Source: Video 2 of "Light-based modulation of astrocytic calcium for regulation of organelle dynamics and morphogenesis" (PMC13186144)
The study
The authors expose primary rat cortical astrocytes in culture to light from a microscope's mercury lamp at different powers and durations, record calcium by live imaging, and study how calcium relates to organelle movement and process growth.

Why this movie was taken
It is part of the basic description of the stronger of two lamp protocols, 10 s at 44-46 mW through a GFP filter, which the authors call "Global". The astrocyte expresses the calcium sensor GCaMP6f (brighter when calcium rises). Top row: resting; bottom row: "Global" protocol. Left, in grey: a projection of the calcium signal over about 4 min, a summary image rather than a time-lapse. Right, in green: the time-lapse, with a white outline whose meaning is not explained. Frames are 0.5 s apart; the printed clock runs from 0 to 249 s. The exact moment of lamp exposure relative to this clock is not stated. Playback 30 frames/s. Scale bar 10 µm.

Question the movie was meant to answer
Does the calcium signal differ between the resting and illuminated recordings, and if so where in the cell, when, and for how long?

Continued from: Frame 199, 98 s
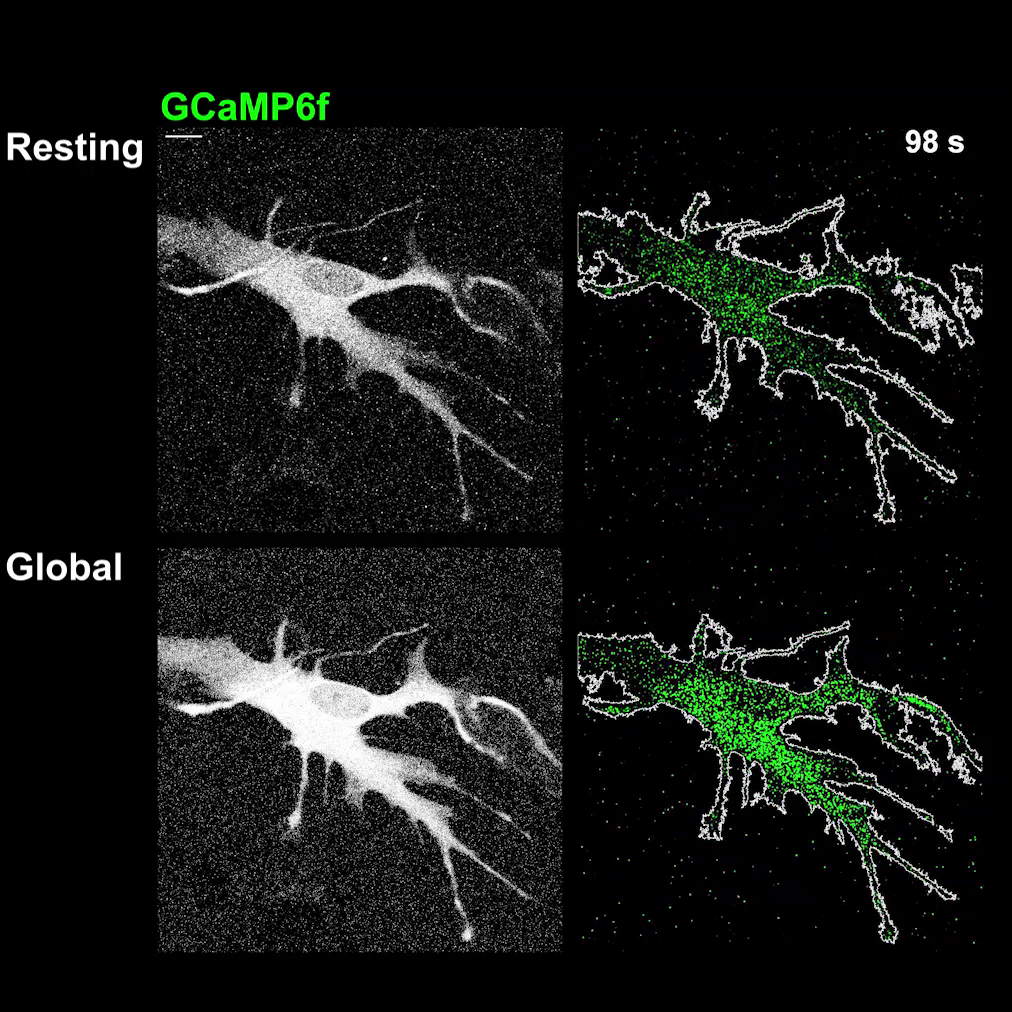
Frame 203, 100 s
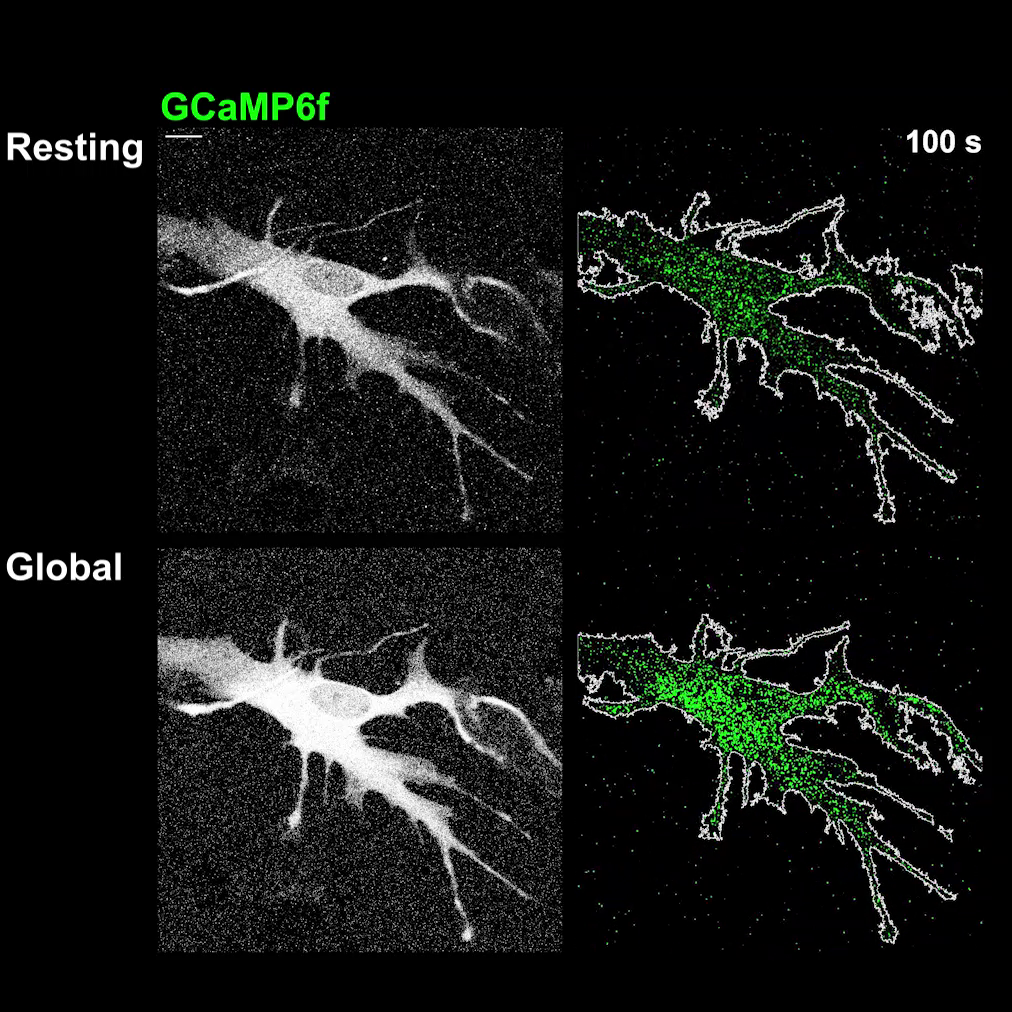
The illuminated astrocyte is passing this calcium rise across the soma toward the broad left arm, while the region that rose first begins to recover. GCaMP6f is densest in the lower soma and base of the lower arm at 98 s, then in the mid-soma at 99 s. By 100 s it is densest in the left part of the soma, with the lower arm sparser.

The peak shifts by roughly 20 µm in 1.5 to 2 s, about 10 to 13 µm/s. Intracellular calcium waves compiled from many cell types run at 5 to 14 µm/s in activating eggs and 15 to 40 µm/s in other cells (PMC4300085), so this front is of the same order, if rather slow. A front that builds ahead while fading behind fits regenerative IP3-receptor release better than diffusion alone, and strengthens the inward-wave reading. Behind the front, receptors probably close as pumps catch up. Staggered independent releases could still mimic this order.

The wave reaches the side where the 71 s rise began, so this region can both start and receive a wave. The curved branch's streak peaks at about 99 s, then fades. The resting recording shows no comparable sweep.

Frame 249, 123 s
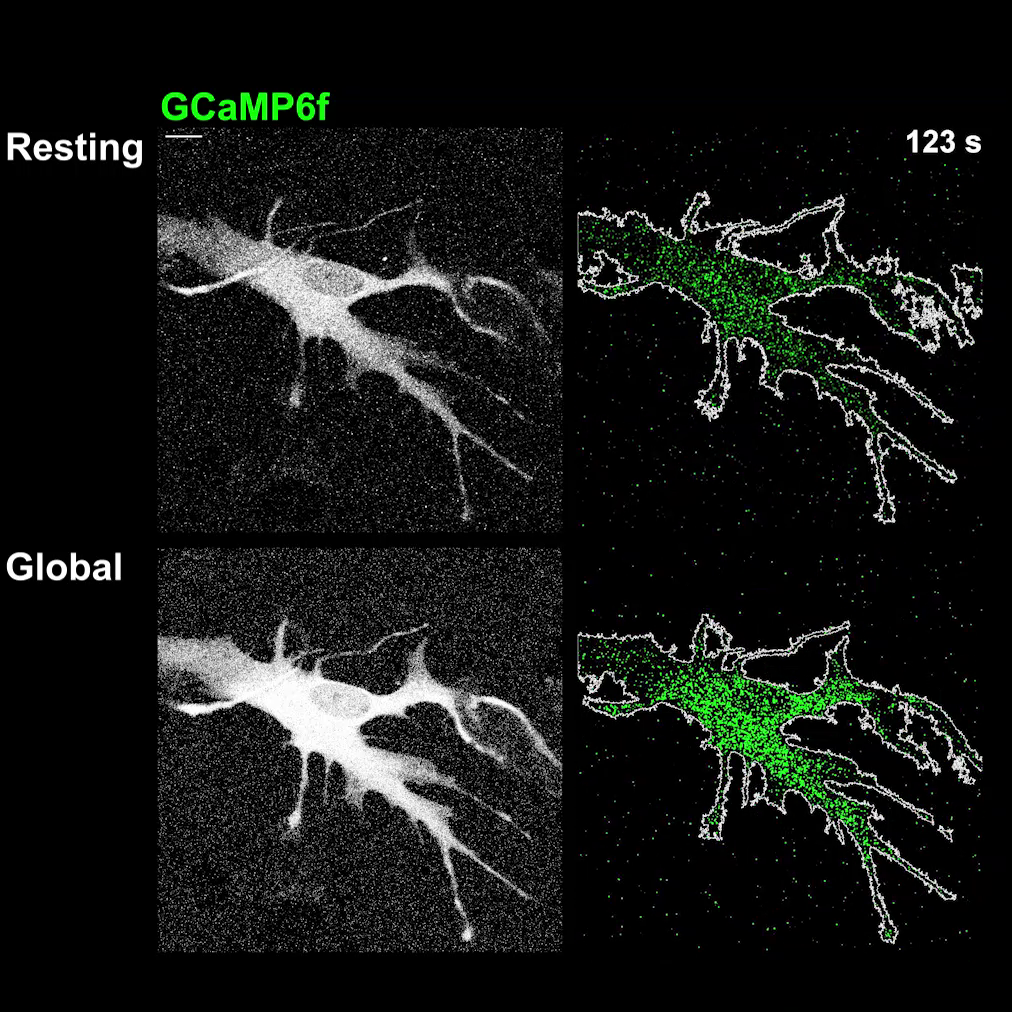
The illuminated astrocyte launches a wave that spreads from its soma out into its arms. After the previous wave passes, GCaMP6f brightens at the branch point beyond the nucleus by 104.5 s, then there and in a curved distal branch together at about 108 s. The soma fluctuates, with its lowest point near 116 s, then gains almost half within 4 s. The peak comes in the left and central soma at about 120 s, the lower soma at 121 s, the lower arm at 121.5 to 123 s and its fork by 123.5 s; the arm beyond the nucleus also peaks at 123 s. That is about 60 µm at roughly 16 µm/s, the reverse of the inward wave at 98 to 100 s, and it fits IP3-receptor clusters relaying release outward.

Soma rises so far have come at irregular gaps of roughly 9 to 30 s. This does not suggest a fixed oscillator; more likely, different sites fire when their receptors and stores have recovered enough, and some recruit the soma.

At rest, the slender left process lights clearly at 116 s and is nearly dim by 119 s, without recruiting the soma. This strengthens the view that local excitability exists without the lamp, and that light mainly adds soma involvement.

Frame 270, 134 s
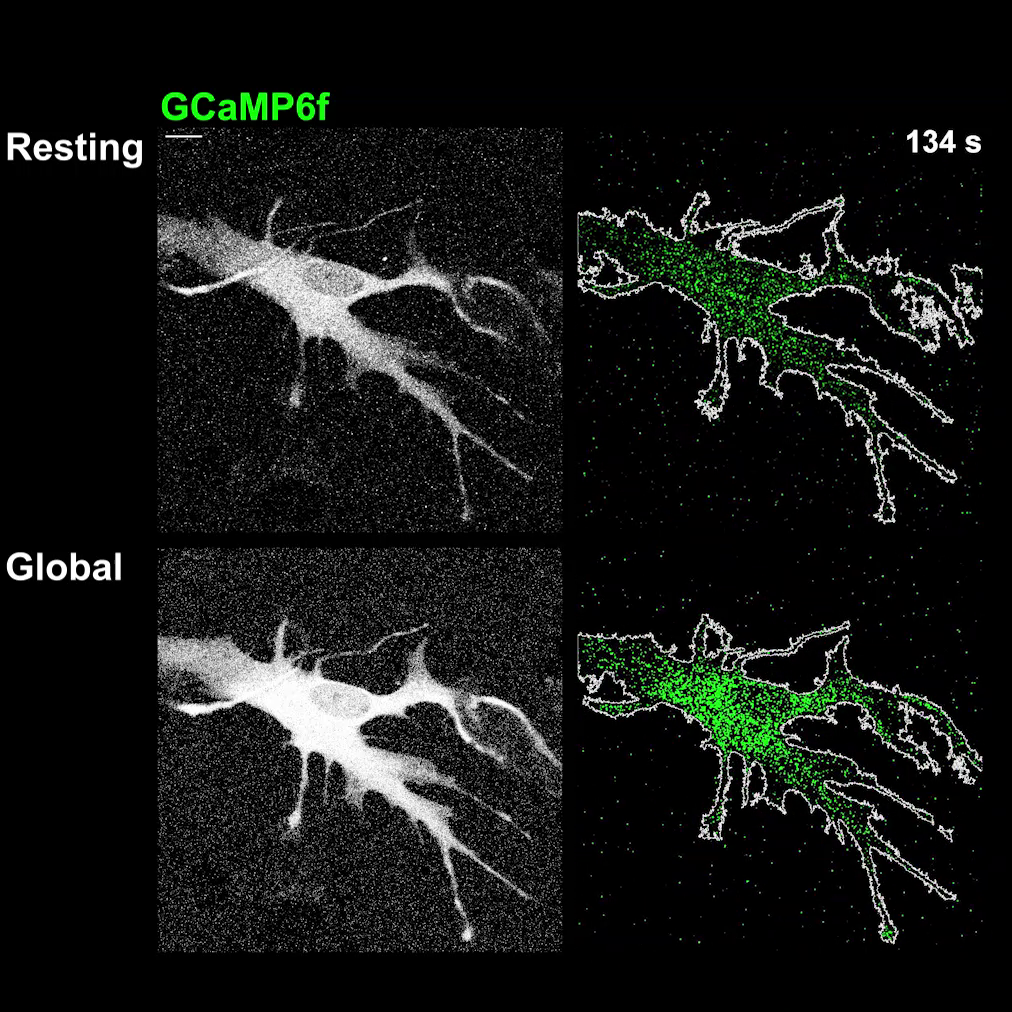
The illuminated astrocyte lets its soma fall, fires several processes, then raises soma calcium again. GCaMP6f in the soma declines from its peak at 120 s, unevenly, to a low near 131 s, while the swollen tip of the short process brightens twice, near 122 and 125 s. At about 128 s the slender left process lights along its length, as do the branch point beyond the nucleus and its curved branches. These sites lie on opposite sides of the soma, so either the soma wave reached both with a delay, or each fired from its own receptors, already sensitised by raised calcium or IP3.

The slender process and curved branches fade over 130 to 132 s. The soma then gains about a third within 2 s, and by 134 s its left and central parts are dense again, while the lower soma and lower arm stay sparse. This rise comes only about 14 s after the last and involves a smaller part of the cell, which fits irregular release from sites that recover at different rates. The resting recording shows no comparable event.

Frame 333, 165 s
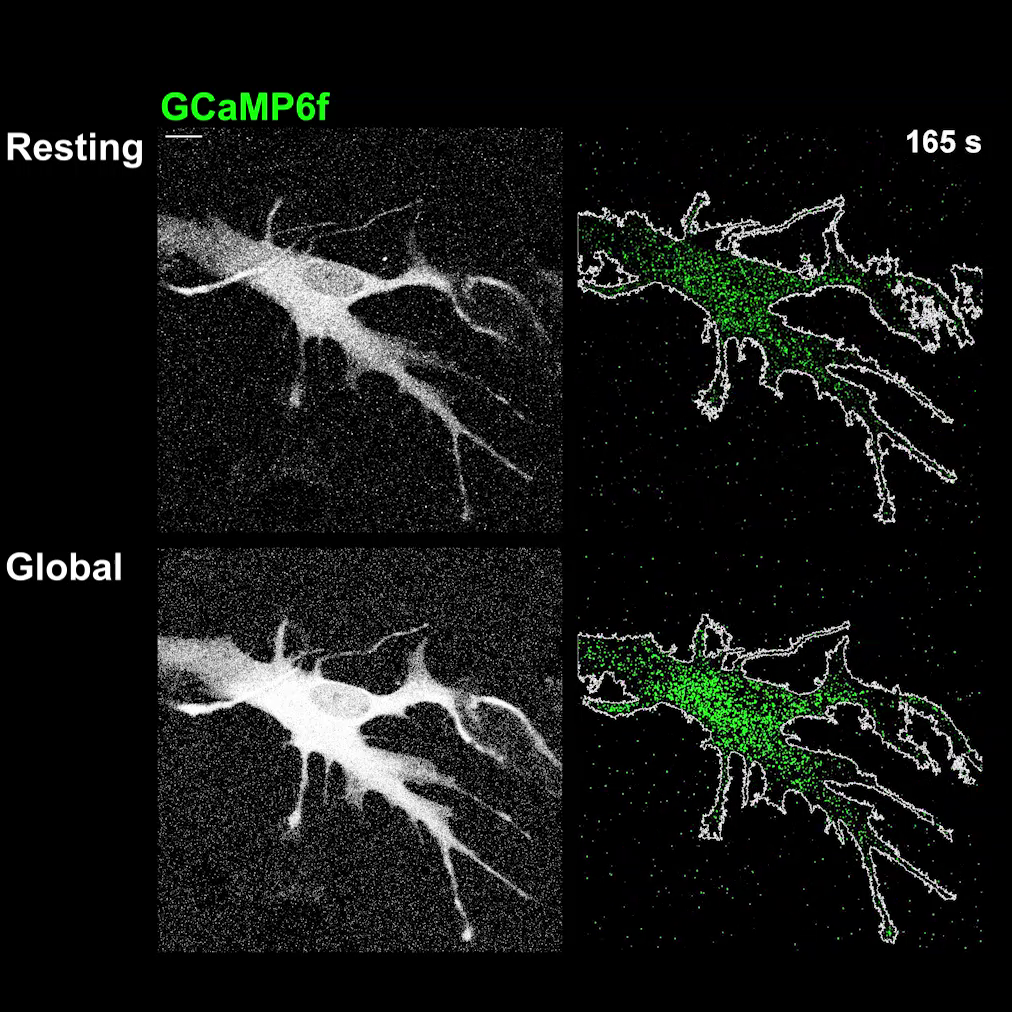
The illuminated astrocyte repeatedly raises calcium in its soma, with waves entering from the lower arm, while that arm's own signal runs down. GCaMP6f rises in the outer lower arm at about 141.5 s and reaches the left and central soma by 144 s, about 60 µm at roughly 19 µm/s. The left soma is then about three times rest, one of its two highest points. The soma and the arm beyond the nucleus peak together at 150 to 151 s, and another rise enters from the lower arm at 154 s and reaches the left soma by 156 s. At 160 s the arm beyond the nucleus fires strongly almost alone. By 165 s that arm has dimmed sharply and the lower arm is close to its resting signal, while the soma falls less.

Regenerative IP3-receptor release fits these fronts, and the solo arm event shows that a strong local rise need not recruit the soma.

A 10 s exposure cannot directly drive activity over this whole period, so light probably leaves a lasting change. Reactive oxygen species that sensitise IP3 receptors, or continued IP3 production, could do this, with store-operated entry refilling stores; none is measured here. At rest, the broad left arm brightens locally near 136 s, but the soma stays low.

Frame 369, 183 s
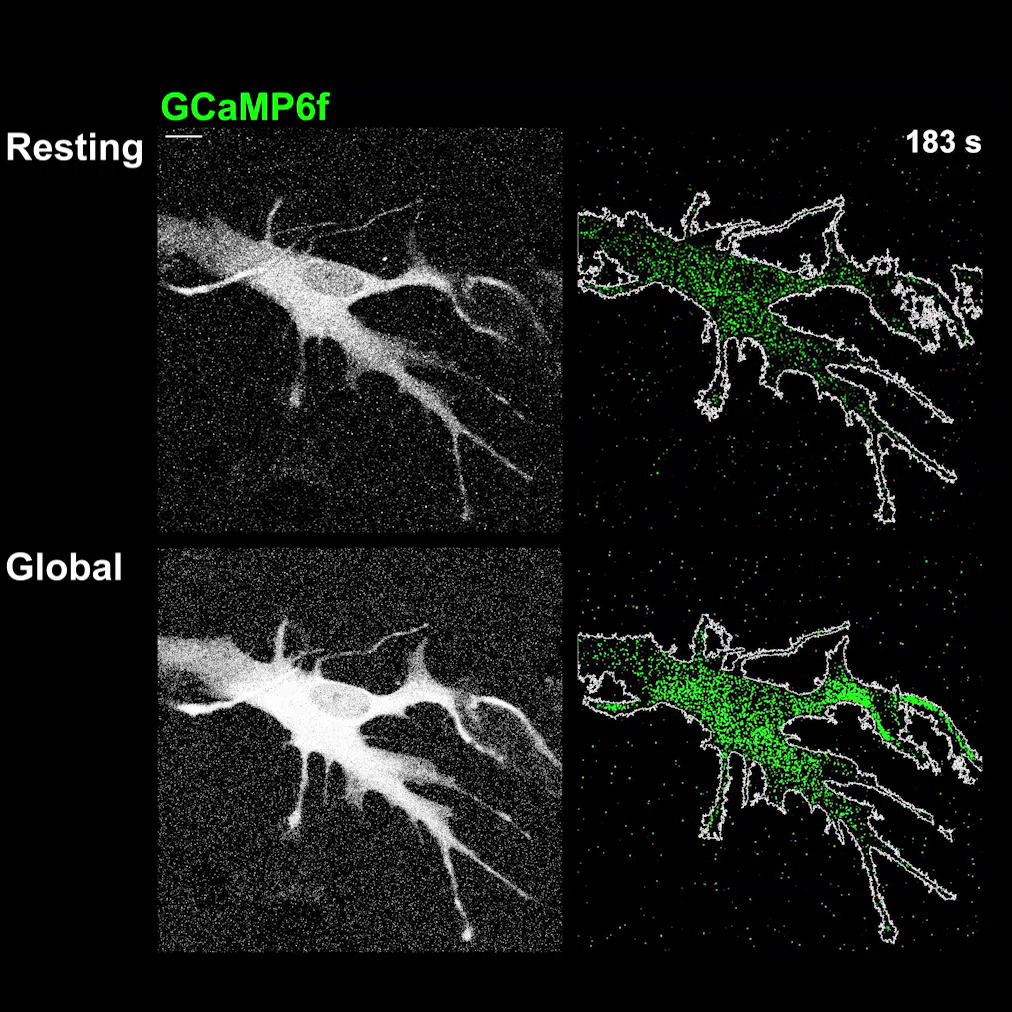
The illuminated astrocyte raises soma calcium twice, about 12 s apart, and then fires its distal branches beyond the nucleus. GCaMP6f becomes dense in the soma at 168 s, with a streak in the slender left process, and is sparser by 171 s. A smaller rise in the left soma at 173 s is joined by the broad left arm, and the short process brightens near its swollen tip at 177 s. The soma and the arm beyond the nucleus are denser again at 180 s. Then the outer curved branch lights up on its own from about 182.5 s, and by 183 to 183.5 s the branch point and the other curved branch flare within half a second.

Because the curved branch leads, it probably fired locally, by IP3-receptor release or membrane entry, and the rise is spreading inward. The soma rise at 180 s may have primed it, but the arm between them was dimming, so this is not simple outward spread.

The cell's response is becoming uneven. Distal branches fire as strongly as ever, but these soma rises are lower than those at 144 and 151 s, and between events the thick lower arm falls to its resting signal. The resting recording shows no comparable event.

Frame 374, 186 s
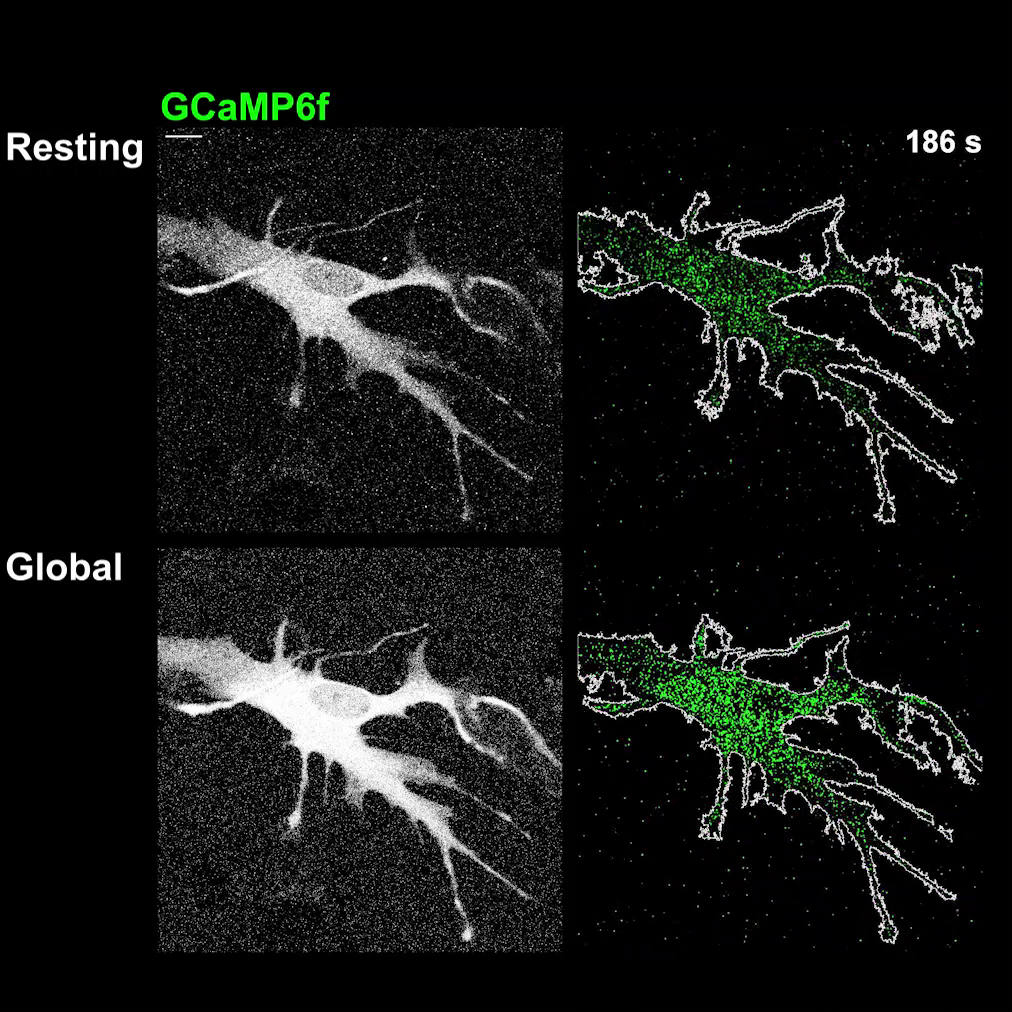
The illuminated astrocyte sends calcium inward from its distal branches, but the wave stops where the arm meets the soma. GCaMP6f is strongest at the branch point and in both curved branches at 183.5 to 184 s, then fills the arm between branch point and soma by about 184.5 s as the curved branches dim. That arm fades over 185 to 186 s. The soma gains nothing: its left and central parts stay level and its lower part becomes sparser.

From curved branch to arm, the peak covers about 40 µm in 1.5 s, roughly 25 µm/s, though half-second sampling makes this approximate. Fading behind the front suggests a regenerative IP3-receptor wave, with receptors closing and pumps clearing the thin branches first.

The branches thus act as a source whose wave fails at the cell body, although it is one of the brightest events in the recording. In mouse hippocampal astrocytes too, some events that start in distal processes decay without activating the soma (PMC11089000). Here the larger soma volume may dilute the arriving calcium, or its IP3 receptors may still be recovering from the rise at 180 s. The resting recording shows no comparable sweep.

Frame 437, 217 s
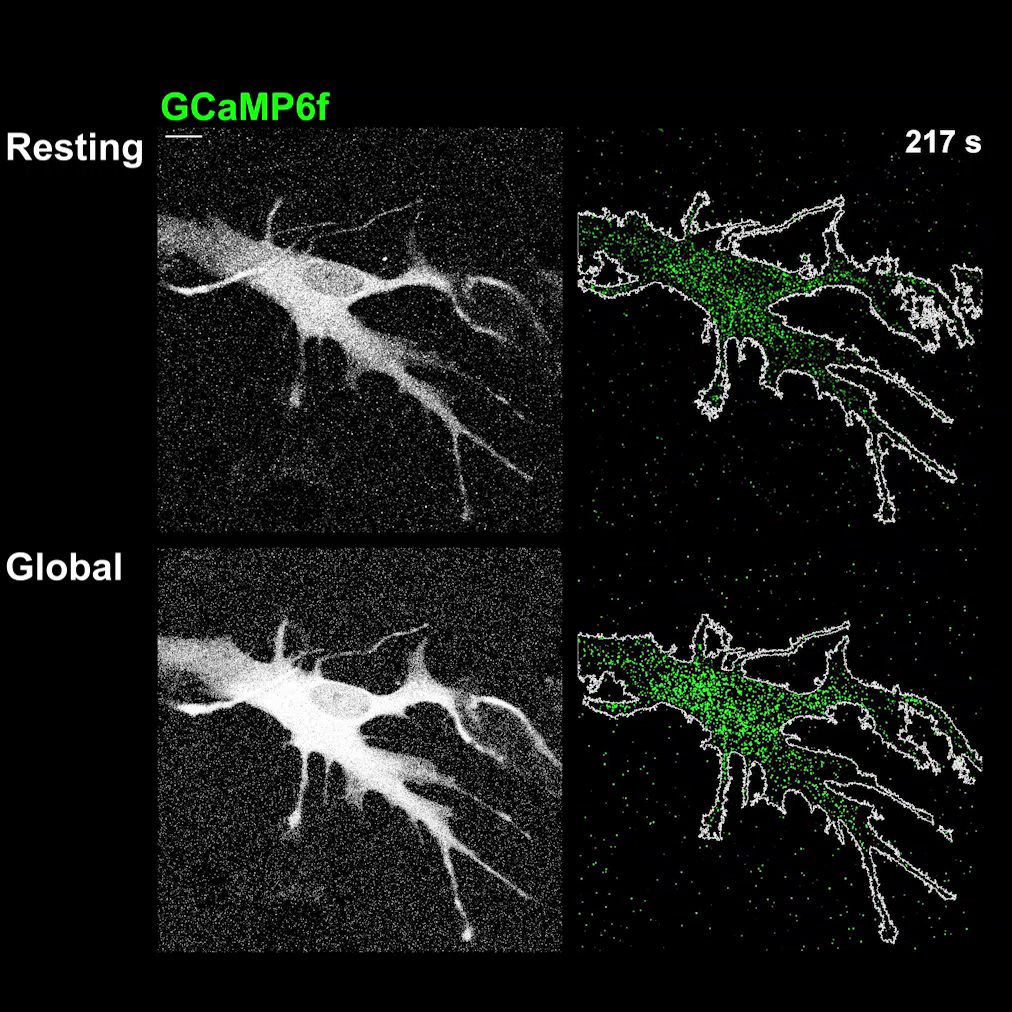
The illuminated astrocyte makes two more soma-wide rises, each spreading into the broad left arm, and then sinks to its lowest level so far. GCaMP6f in the soma falls until about 192 s, then gains more than half and peaks at 198 s; the broad left arm peaks about 2 s later, some 25 µm away. A weaker soma rise at 207.5 s is again followed by the broad left arm near 210 s. The thick lower arm barely responds and the arm beyond the nucleus shows no matching surge, so release probably relays along the left side only. Partly refilled stores or IP3 receptors still recovering could block the other routes.

By 217 s the soma signal is only about 1.3 times rest. Successive peaks and troughs have both been dropping since about 150 s, so the light's effect is probably wearing off, although bleaching or a slow focus change could add to this.

At rest, the thread and slender left process brighten briefly at 195 to 197 s, and the fork of the long lower arm lights up over 203 to 208 s and is dim by 212 s, all without raising the soma. The resting fork had also fired near 41 and 63 s, so it is probably intrinsically excitable.

